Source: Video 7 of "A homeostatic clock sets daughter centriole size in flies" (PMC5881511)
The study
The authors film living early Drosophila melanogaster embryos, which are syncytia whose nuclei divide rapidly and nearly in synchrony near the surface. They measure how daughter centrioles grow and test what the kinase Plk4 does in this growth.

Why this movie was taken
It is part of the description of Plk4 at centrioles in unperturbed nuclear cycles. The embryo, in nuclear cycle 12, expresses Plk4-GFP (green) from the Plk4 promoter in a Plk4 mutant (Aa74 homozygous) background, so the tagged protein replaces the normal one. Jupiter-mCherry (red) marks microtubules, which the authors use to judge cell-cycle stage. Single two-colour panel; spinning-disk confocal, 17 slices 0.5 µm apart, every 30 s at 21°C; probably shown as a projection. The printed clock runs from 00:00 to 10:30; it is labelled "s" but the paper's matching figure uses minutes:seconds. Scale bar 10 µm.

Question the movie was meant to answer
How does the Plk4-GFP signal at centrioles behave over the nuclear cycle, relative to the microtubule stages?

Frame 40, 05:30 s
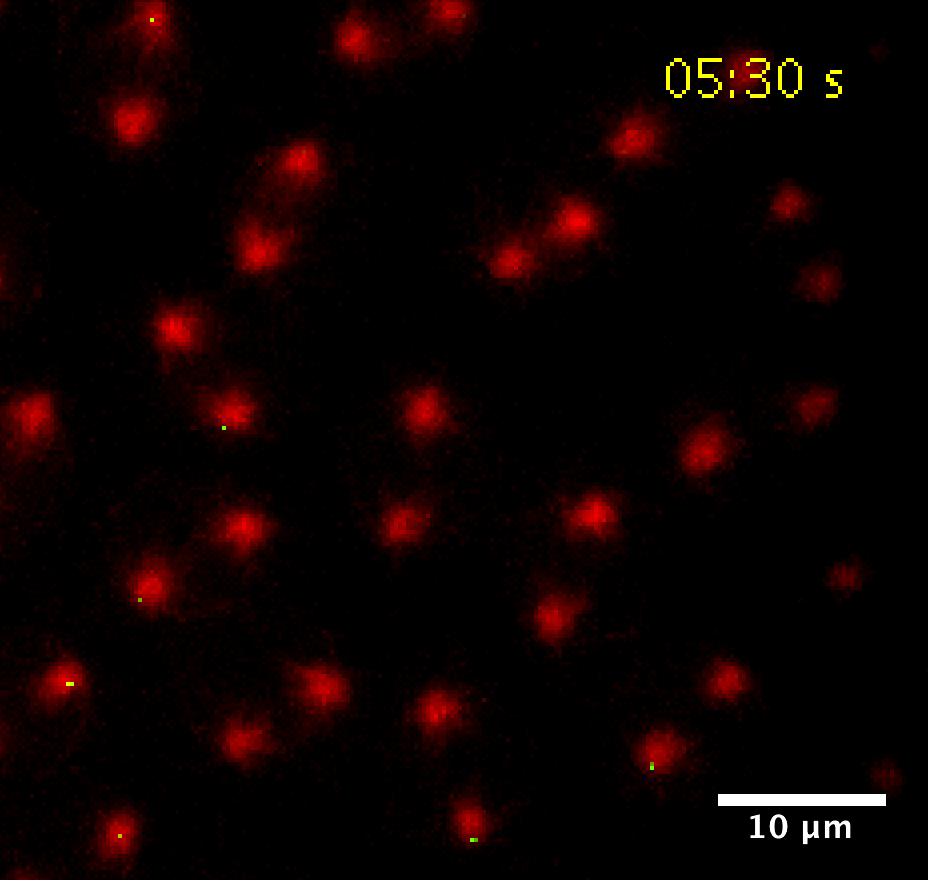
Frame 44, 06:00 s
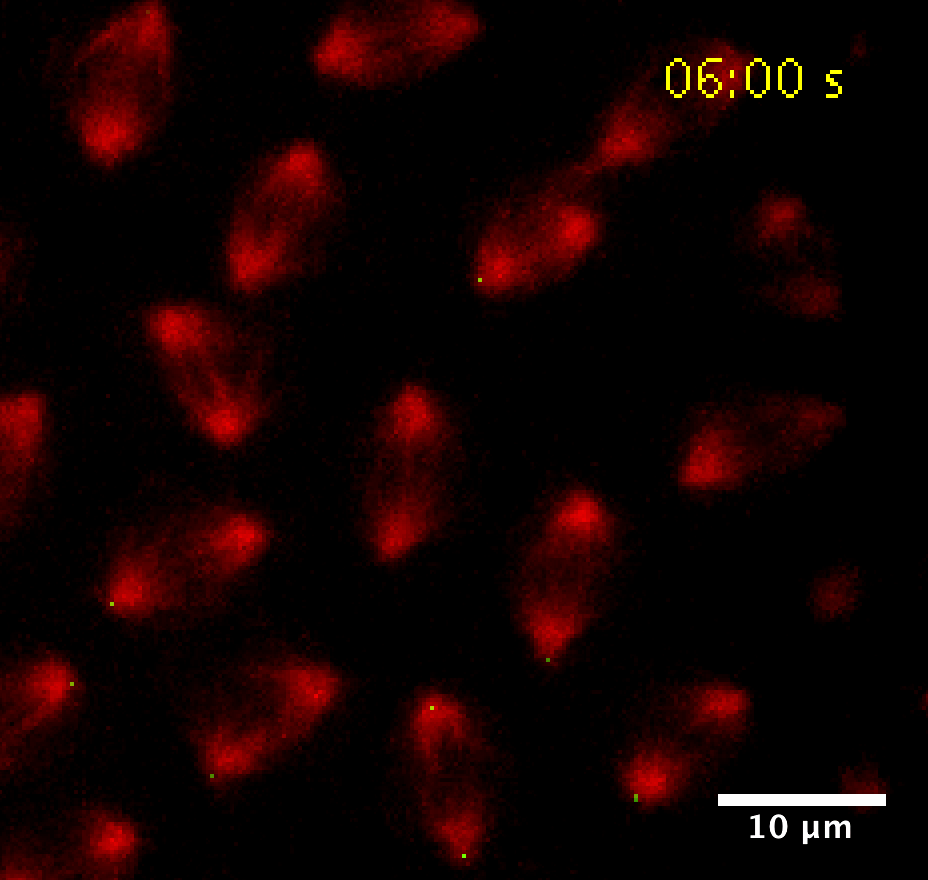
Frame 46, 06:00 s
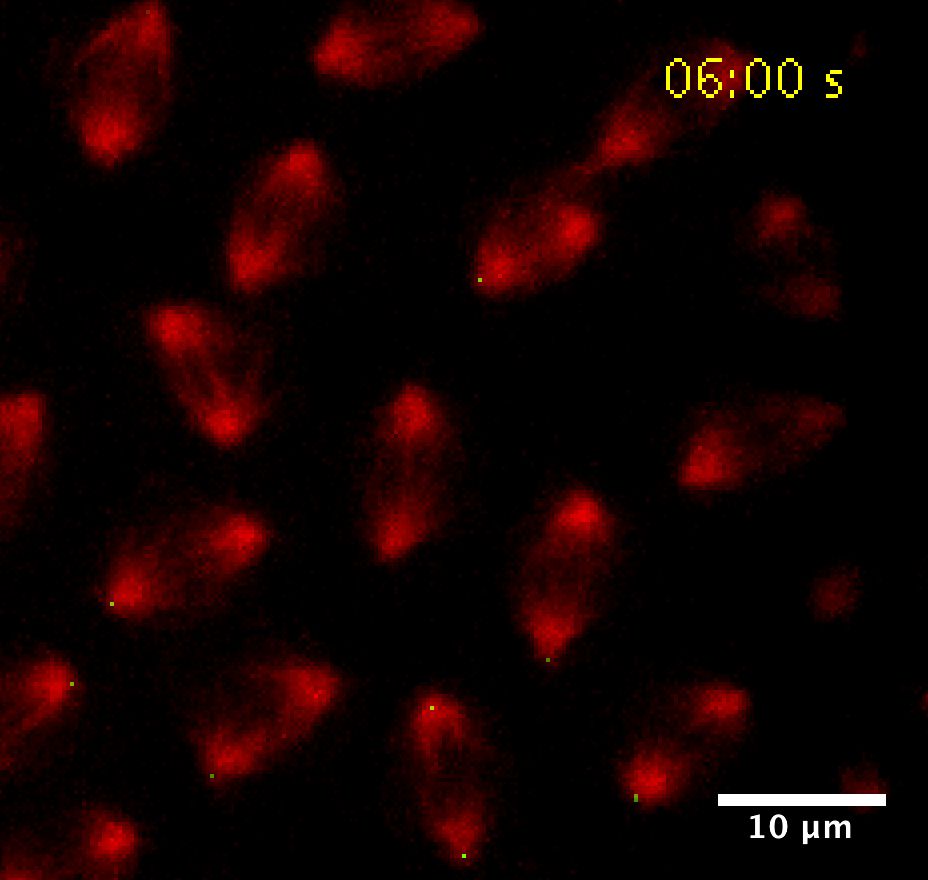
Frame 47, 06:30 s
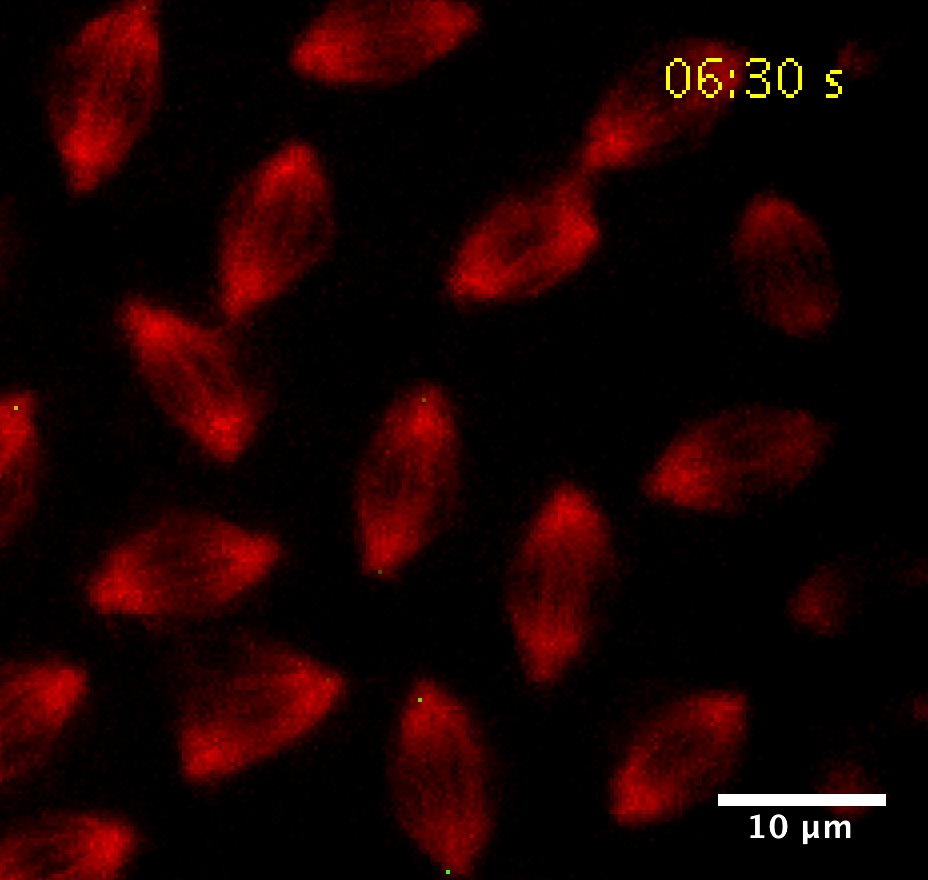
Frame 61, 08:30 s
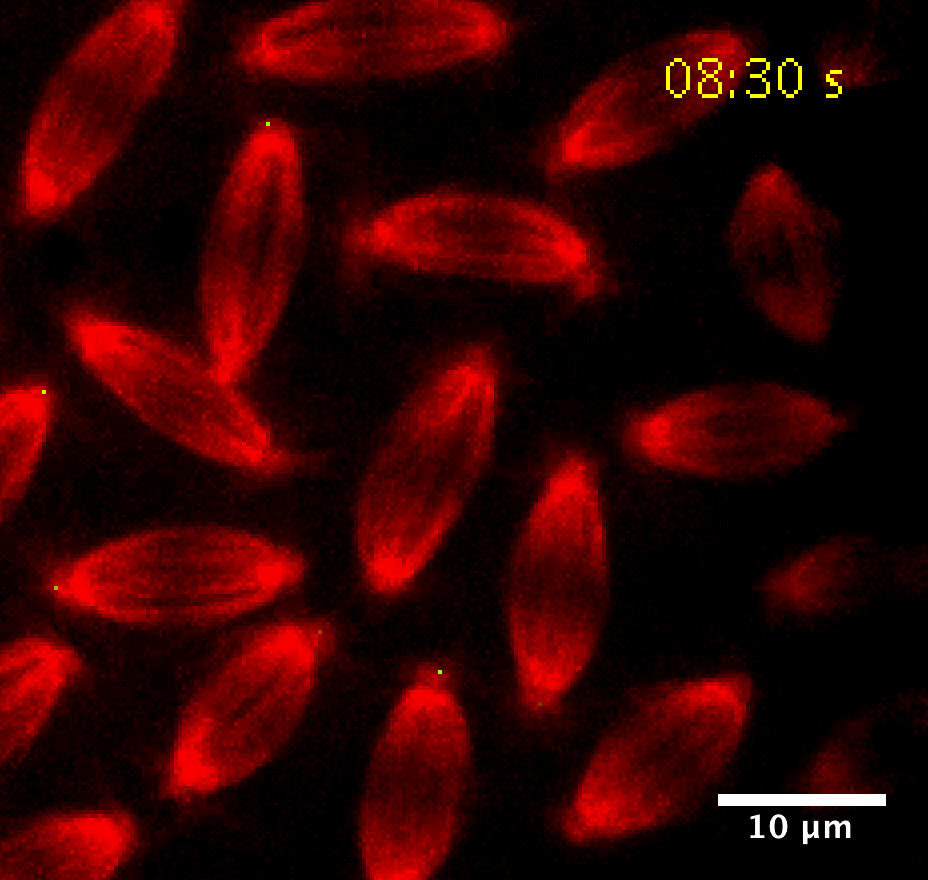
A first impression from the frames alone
The pole that keeps Plk4 longest may also be the first to regain it. Seen: each of these four spindles has one detectable Plk4-GFP focus at 06:00, and at 09:00 a focus is back at the same pole while the sister pole is still blank. On the long spindle, the same pole carries one of the stronger foci from early S phase, still shows one at 06:00 and is marked again by 08:00. Inference: centrioles sharing one cytoplasm may keep different Plk4 capacities through the mitotic low, perhaps through older or larger Asterless pools. This would weaken the earlier reading that one-pole foci are only threshold flicker. Caveats: the sample is four spindles; one of them had the stronger focus on the other sibling at 04:30; two of the eight late foci do not clearly fit; and all four favoured poles point in a similar direction, so tilt in depth or uneven detection could also give persistence.

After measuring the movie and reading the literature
Same pole shows Plk4 early and late
In one fly embryo, four of the five spindles with a single clear Plk4 speck early in mitosis (06:00) showed it at the same pole late in mitosis (09:00), but the pole that kept Plk4 longest was not the one that regained it more often, and a left-right imaging or tilt bias could explain the match.

The tests this idea most needs, pole depth from raw stacks and a centriole-age or Asterless marker in several embryos, cannot be run here. The tests that could be run mostly go against it: the pole that keeps Plk4 longest does not predict which pole regains it (1 spindle for, 2 against, 7 uninformative).

Plk4 starts centriole duplication, and in fly embryos its centriolar signal is lowest at metaphase. The first reader saw four spindles whose only Plk4 speck at 06:00 sat at the pole lit again at 09:00, and suggested that sibling centrosomes differ in Plk4 capacity.

Those snapshots are correct. Of five spindles with one clear focus at 06:00 and both poles in view, four show a focus only at that pole at 09:00; the fifth does so at 09:30. But the specks are one or two pixels on a background clipped to zero, and the frames between disagree. On the oblique spindle the sister pole alone is lit at 07:00 and 08:30. On the central spindle the lower pole is bright at 07:00, yet the upper returns first. One pole elsewhere is saturated at 08:30 and blank at 09:00.

Over ten spindles, total signal left in 05:30-07:00 goes with signal returning by 09:00 (weighted p=0.031). Counting direction alone gives five for, two against (p=0.23). Dropping one spindle raises the weighted p to as much as 0.06, and four of sixteen uncorrected window choices fall below 0.05.

The bias also has a direction. Returning signal is higher at the left pole in seven of eight spindles, and microtubule signal is brighter on the left in nine of ten at 08:30. Once spindles are oriented left to right, no link between residual and return is detected (p=0.26), though ten spindles give little power. The red bias is absent at 06:00, so tilt is not shown either.

The clearest case is already printed: the example pair in Fig. 9A matches the long spindle, one sibling dotted at 05:30, 07:30 and 08:30, the other blank until 09:30. The text does not comment and plots embryo means. The known background is that old centrosomes carry more Asterless in early S phase (PMC4046630).

Verdict: a real snapshot match in four of five spindles of one embryo; cause untested; 'different Plk4 capacity' not supported.

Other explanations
1. True sibling difference in Plk4 or its receptor, e.g. an older, Asl-richer centrosome (about 15%). For: 4 of 5 spindles match 06:00 to 09:00; weighted p=0.031; old centrosomes carry more Asl-GFP in early S (PMC4046630). Against: last-kept vs first-regained is null (1 vs 2, p=0.75); sign p=0.23; direction-adjusted p=0.26; late S-phase sibling rank only trends (p=0.11 with residual, 0.08 with return); the Asl difference narrows as new centrosomes catch up; no age marker or Asl here.
2. Pure flicker with chance agreement (about 20%). For: blinking foci, and the four spindles were chosen after looking (4/4 alone is p=0.125 two-sided). Against: long and upright spindles are consistent over several frames.
3. Left-to-right mitotic wave. Could give earlier return on the left but predicts earlier loss there too, whereas four left/lower poles were the ones lit at 06:00 (inference); not separately tested.
4. Playback/compression artefact: not supported; both loops agree and blocks are uniform.
5. Red bleed-through: unlikely; most bright spindle poles have zero green.

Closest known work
Nearest: PMC5881511, the source (opened by passages; Fig. 9 viewed): same movie, with one pair showing the pattern in Fig. 9A. Left as new: only an unremarked 06:00-to-09:00 match in 3 more spindles of the same embryo.
PMC4046630 (opened): sibling centrosomes differ strongly in Asl-GFP in early S, old always more. Same system and Plk4's recruiter; differs: not Plk4, not persistence through mitosis.
PMC7327525 (opened by passages): Plk4-NG oscillations per centriole, M-phase trough; in cyclin-depleted embryos fertile centrioles carry more Plk4 than sterile. Differs: no sibling-pole comparison in the passages read.
PMC8767211 (opened): position of daughter assembly, not Plk4 level.
PMC7433902 (abstract in search only): Polo/Centrobin asymmetry in neuroblasts.

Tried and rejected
1. Second half of the file as a repeat: same series.
2. Literal 'last kept vs first regained': 1 concordant, 2 discordant, p=0.75.
3. Sixteen combinations of windows: weighted p from 0.03 to 0.81; all sign tests above 0.05; the best case depends on including 05:30-06:00 and 09:00-09:30.
4. Orienting spindles left-right before correlating: p=0.26.
5. Sibling rank at 03:00-05:00 as predictor: trends only, p=0.08 and 0.11. Early-S links were unreliable for several pairs.
6. Red brightness as depth proxy: suggestive late, absent at 06:00.
7. Video 3 as control: no Plk4, stops at NEB.
Cannot be run: depth of poles, raw intensities, age or Asl marker, other embryos.

